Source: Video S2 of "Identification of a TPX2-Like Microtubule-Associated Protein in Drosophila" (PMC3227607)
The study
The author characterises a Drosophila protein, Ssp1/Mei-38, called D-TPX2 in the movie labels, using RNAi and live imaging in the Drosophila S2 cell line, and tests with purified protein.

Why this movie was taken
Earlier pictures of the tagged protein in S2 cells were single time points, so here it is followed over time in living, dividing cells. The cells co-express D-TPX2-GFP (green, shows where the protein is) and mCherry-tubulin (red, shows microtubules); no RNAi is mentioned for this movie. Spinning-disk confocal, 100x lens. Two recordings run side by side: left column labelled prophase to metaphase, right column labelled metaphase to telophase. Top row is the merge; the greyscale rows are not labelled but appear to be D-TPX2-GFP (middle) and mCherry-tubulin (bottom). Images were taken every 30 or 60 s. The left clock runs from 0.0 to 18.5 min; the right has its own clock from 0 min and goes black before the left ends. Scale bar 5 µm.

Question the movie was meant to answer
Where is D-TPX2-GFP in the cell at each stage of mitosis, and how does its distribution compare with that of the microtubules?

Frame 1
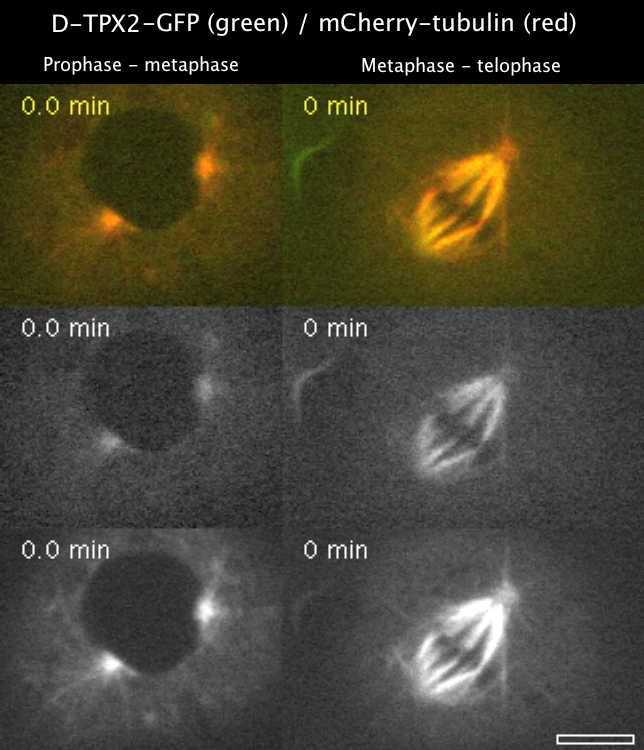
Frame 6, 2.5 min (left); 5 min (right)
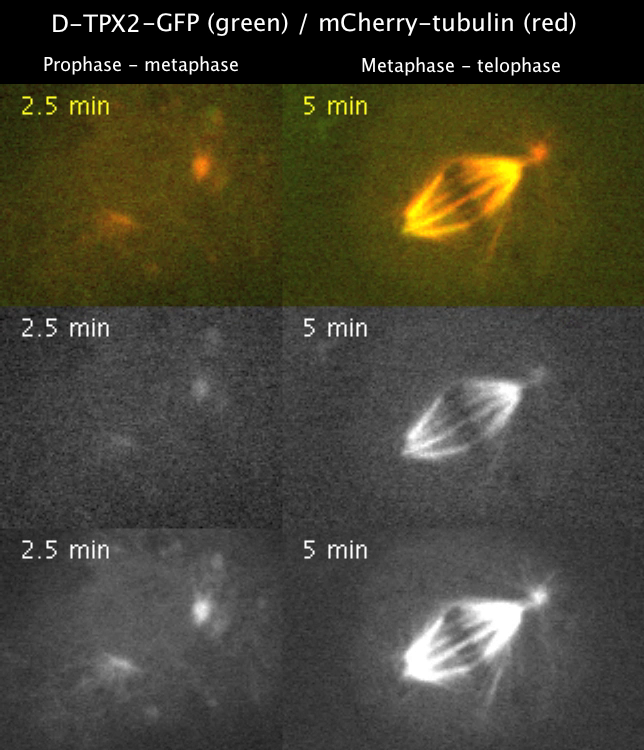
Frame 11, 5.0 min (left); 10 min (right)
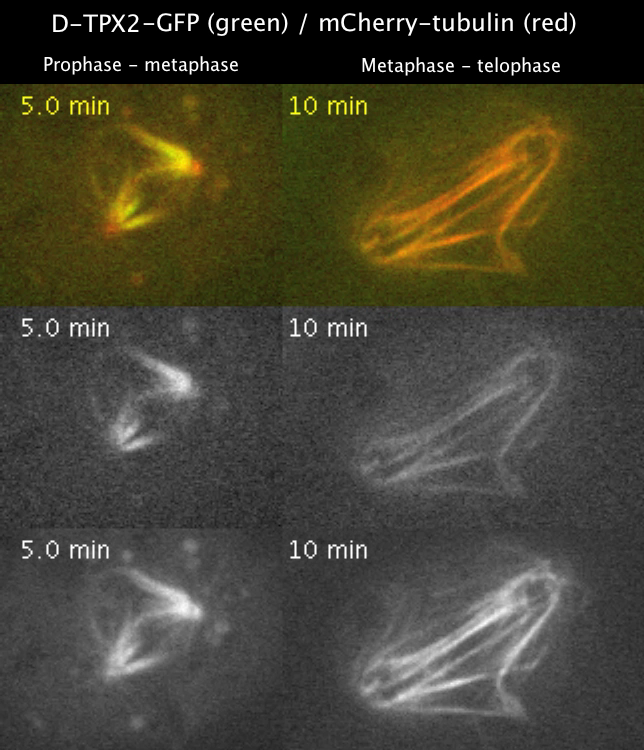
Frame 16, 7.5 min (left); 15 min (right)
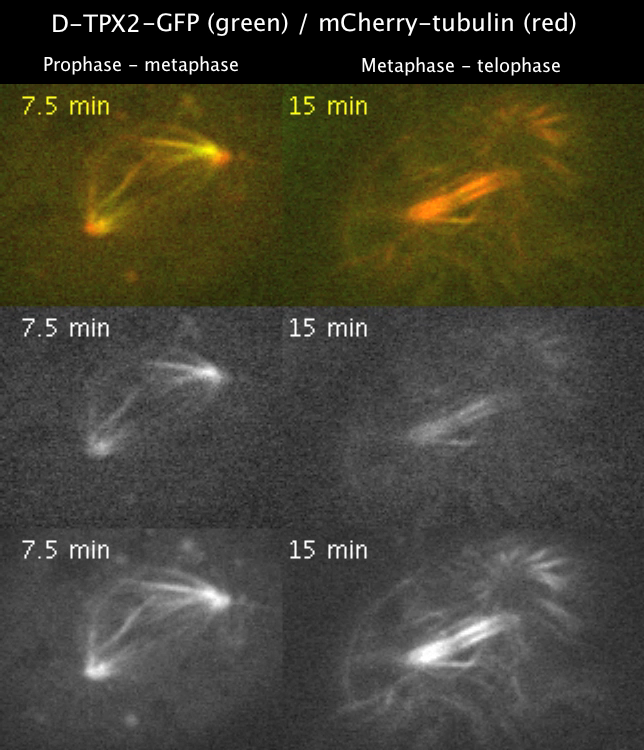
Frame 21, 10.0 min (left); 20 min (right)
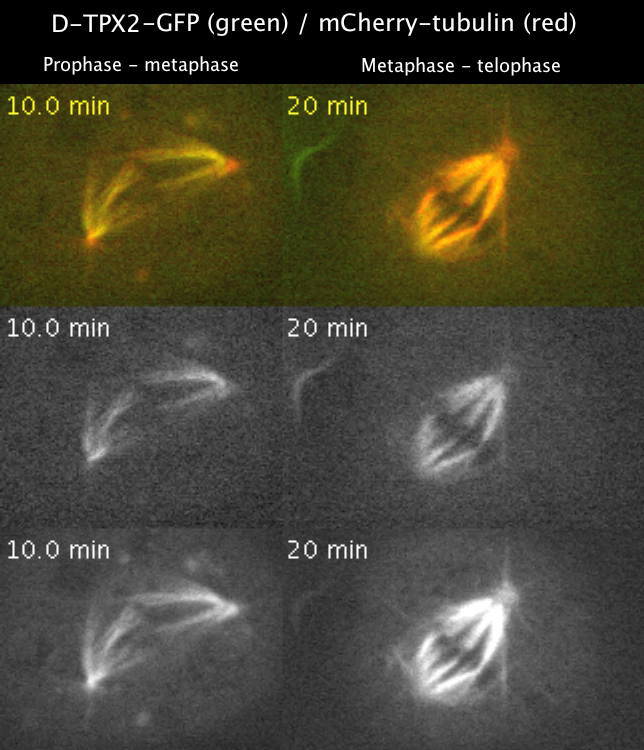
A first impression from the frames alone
Several separate D-TPX2 rods appear near the faint centrosome before a clear pole exists. Seen: the lower centrosome's tubulin focus becomes indistinct at 3.0 to 4.0 min. At 3.5 to 4.0 min, several short, separated D-TPX2 rods lie beside it, at different angles and without a clear common origin. By 5.0 min they converge on a tubulin-rich pole. Established: in Drosophila cells, kinetochore fibres can form from chromosome-associated microtubules and later be gathered to poles by Ncd and dynein. Inference: these rods may be young kinetochore fibres seeded near chromosomes and then focused, rather than fibres grown outward from the centrosome. D-TPX2 would then be a good live marker of that route.

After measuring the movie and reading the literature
D-TPX2 first marks fibres on chromosome side
In the one fly cell filmed entering mitosis, a spindle protein appeared within 30 seconds on short microtubule rods on the chromosome side of both poles, while the microtubules behind the poles stayed poorly labelled; the film does not show where those rods were born.

The tests that would decide the first reader's claim, namely growth direction, a kinetochore marker and depth stacks, cannot be run on this movie. What follows rests on one cell and its two half-spindles.

The rods are real. Until 3.0 min D-TPX2-GFP follows tubulin at the centrosomes at a ratio of 0.39 to 0.47 (display units). At 3.5 min the ratio in the brightest GFP pixels is 1.46, and at 4.0 min four splayed rods, 1 to 2 µm long, sit beside the faint lower aster. All coincide with tubulin, and neither misalignment nor saturation explains them.

The new test compares the two sides of each pole. At 3.5 min, 1.0 to 1.5 µm away, the ratio is 1.39 on the chromosome side and 0.42 behind the lower pole, and 1.28 against 0.48 at the upper pole. The protein therefore does not simply follow tubulin. By 6.0 min the chromosome-side ratio has fallen to about 0.8 and the contrast is weaker. The upper pole also has 0.6 to 0.7 farther behind it, so selectivity is graded.

Three results count against the reader's stronger story. The lower pole fades partly because it probably leaves focus, and tubulin still fills the space behind the rods. Two of the first segments share a vertex. The upper pole, in focus, shows the same GFP pattern on tubulin continuous with the centrosome. Offset GFP thus does not mean detached microtubules. One result counts against my own first draft: labelling does not clearly spread toward the pole, because GFP and tubulin edges move together.

I conclude that D-TPX2 loads early and preferentially onto chromosome-side bundles. That these are kinetochore fibres is likely but unlabelled; that they were seeded near chromosomes is possible but undecided against capture of centrosomal microtubules.

The source paper prints this cell at 4 min in Fig 2A and says spindle microtubules, perhaps including kinetochore ones, become heavily decorated. It does not mention the jump, the side difference or the separated start. Oocyte work reports stronger Mei-38 binding near chromosomes, and S2 regrowth work places Mei-38 on the first kinetochore-driven foci. That second paper calls Mei-38-GFP uniform in untreated cells, unlike this brief stage. Patronin gives a similar pattern. What remains is a modest addition: timing and side selectivity in untreated mitosis. The next step is to repeat it in more cells with CID and EB1 in fast z-stacks.

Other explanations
R1 (reader's claim, about 35%; compatible with the best explanation): the lower rods were nucleated near chromosomes or kinetochores and gathered later. For: such fibres are reported in S2 cells (Maiato 2004, as described in PMC9323100); four splayed rods at 4.0 min. Against: upper-pole GFP is offset on tubulin continuous with the centrosome; aster tubulin fills the lower gap; two arms share a vertex at 3.5 min. The needed tests (growth direction, kinetochore label, z-stack) cannot be run here.
R2 (about 40%; compatible with the best explanation): centrosomal microtubules captured by kinetochores, with the distal part bound. For: upper pole, tubulin in the lower gap. Against: only a slight tubulin dip behind one lower rod (48, 34, 44, 59). R1 and R2 cannot be separated, and both may occur.
R3 lower centrosome leaves focus at 2.5 to 4.0 min (likely contributes, about 60%): tubulin peak 158 to 41, then returns. Explains the faint pole, not the GFP pattern at the in-focus upper pole.
R4 bundling by overexpressed protein (about 15%, contributes): Fig 3C and the text show bundling in interphase. Could thicken rods, but does not predict the side difference.
R5 bleed-through, misregistration or display scaling (<5%): shift 0.5 px or less, stable backgrounds. Scaling of the two channels is unknown, so ratios are relative only.

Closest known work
Nearest: PMC3227607 (source, opened) already prints the rods and states early kinetochore-microtubule decoration; only timing and side selectivity are added. PMC12669969 (opened, passages): Mei-38 binds microtubules near chromosomes more strongly than away from them in oocytes, proposed via PP2A-B56. Same protein and idea; differs in cell type (meiotic, taxol-treated, fixed). PMC9323100 (opened, passages): in S2 cells Mei-38-GFP marks the first kinetochore-driven foci after colcemid and its RNAi delays regrowth. Same protein and cell line, but after drug; in untreated cells they call Mei-38-GFP uniform on spindle microtubules in all phases, unlike 3.5 to 4.0 min here. PMC6469034 (opened, passages): Patronin-GFP appears on short bundle segments near chromosomes in S2 prometaphase and stays separated from centrosomes. Similar pattern, different protein; its poleward spread is not established here. PMC6003134 (opened, passages): S2 ultrastructure, nothing on D-TPX2 in the passages returned. Maiato 2004 and Goshima 2005: not opened; the two ids I guessed were unavailable.

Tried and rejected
Poleward extension of labelling: proposed in my first draft, rejected because the GFP-to-tubulin edge gap shows no clear closing after 3.5 min. Lower gap as proof of detachment: rejected, since aster tubulin fills it and the upper pole shows the same pattern. Edge movement as minus-end growth: rejected, since the tubulin edge moves too and distal edges follow. Upper-pole gap of 1.4 to 0.5 µm on one axis was not reproduced on the pole-to-pole axis (0.66, 0.39, 0.53 µm), so it is not used. Tubulin-excess pole position at 4.0 min, lower (128,141), falls beside a rod and is not used. Saturation, duplicate frames and channel shift do not explain the pattern. S1 is too coarse to show first fibres.

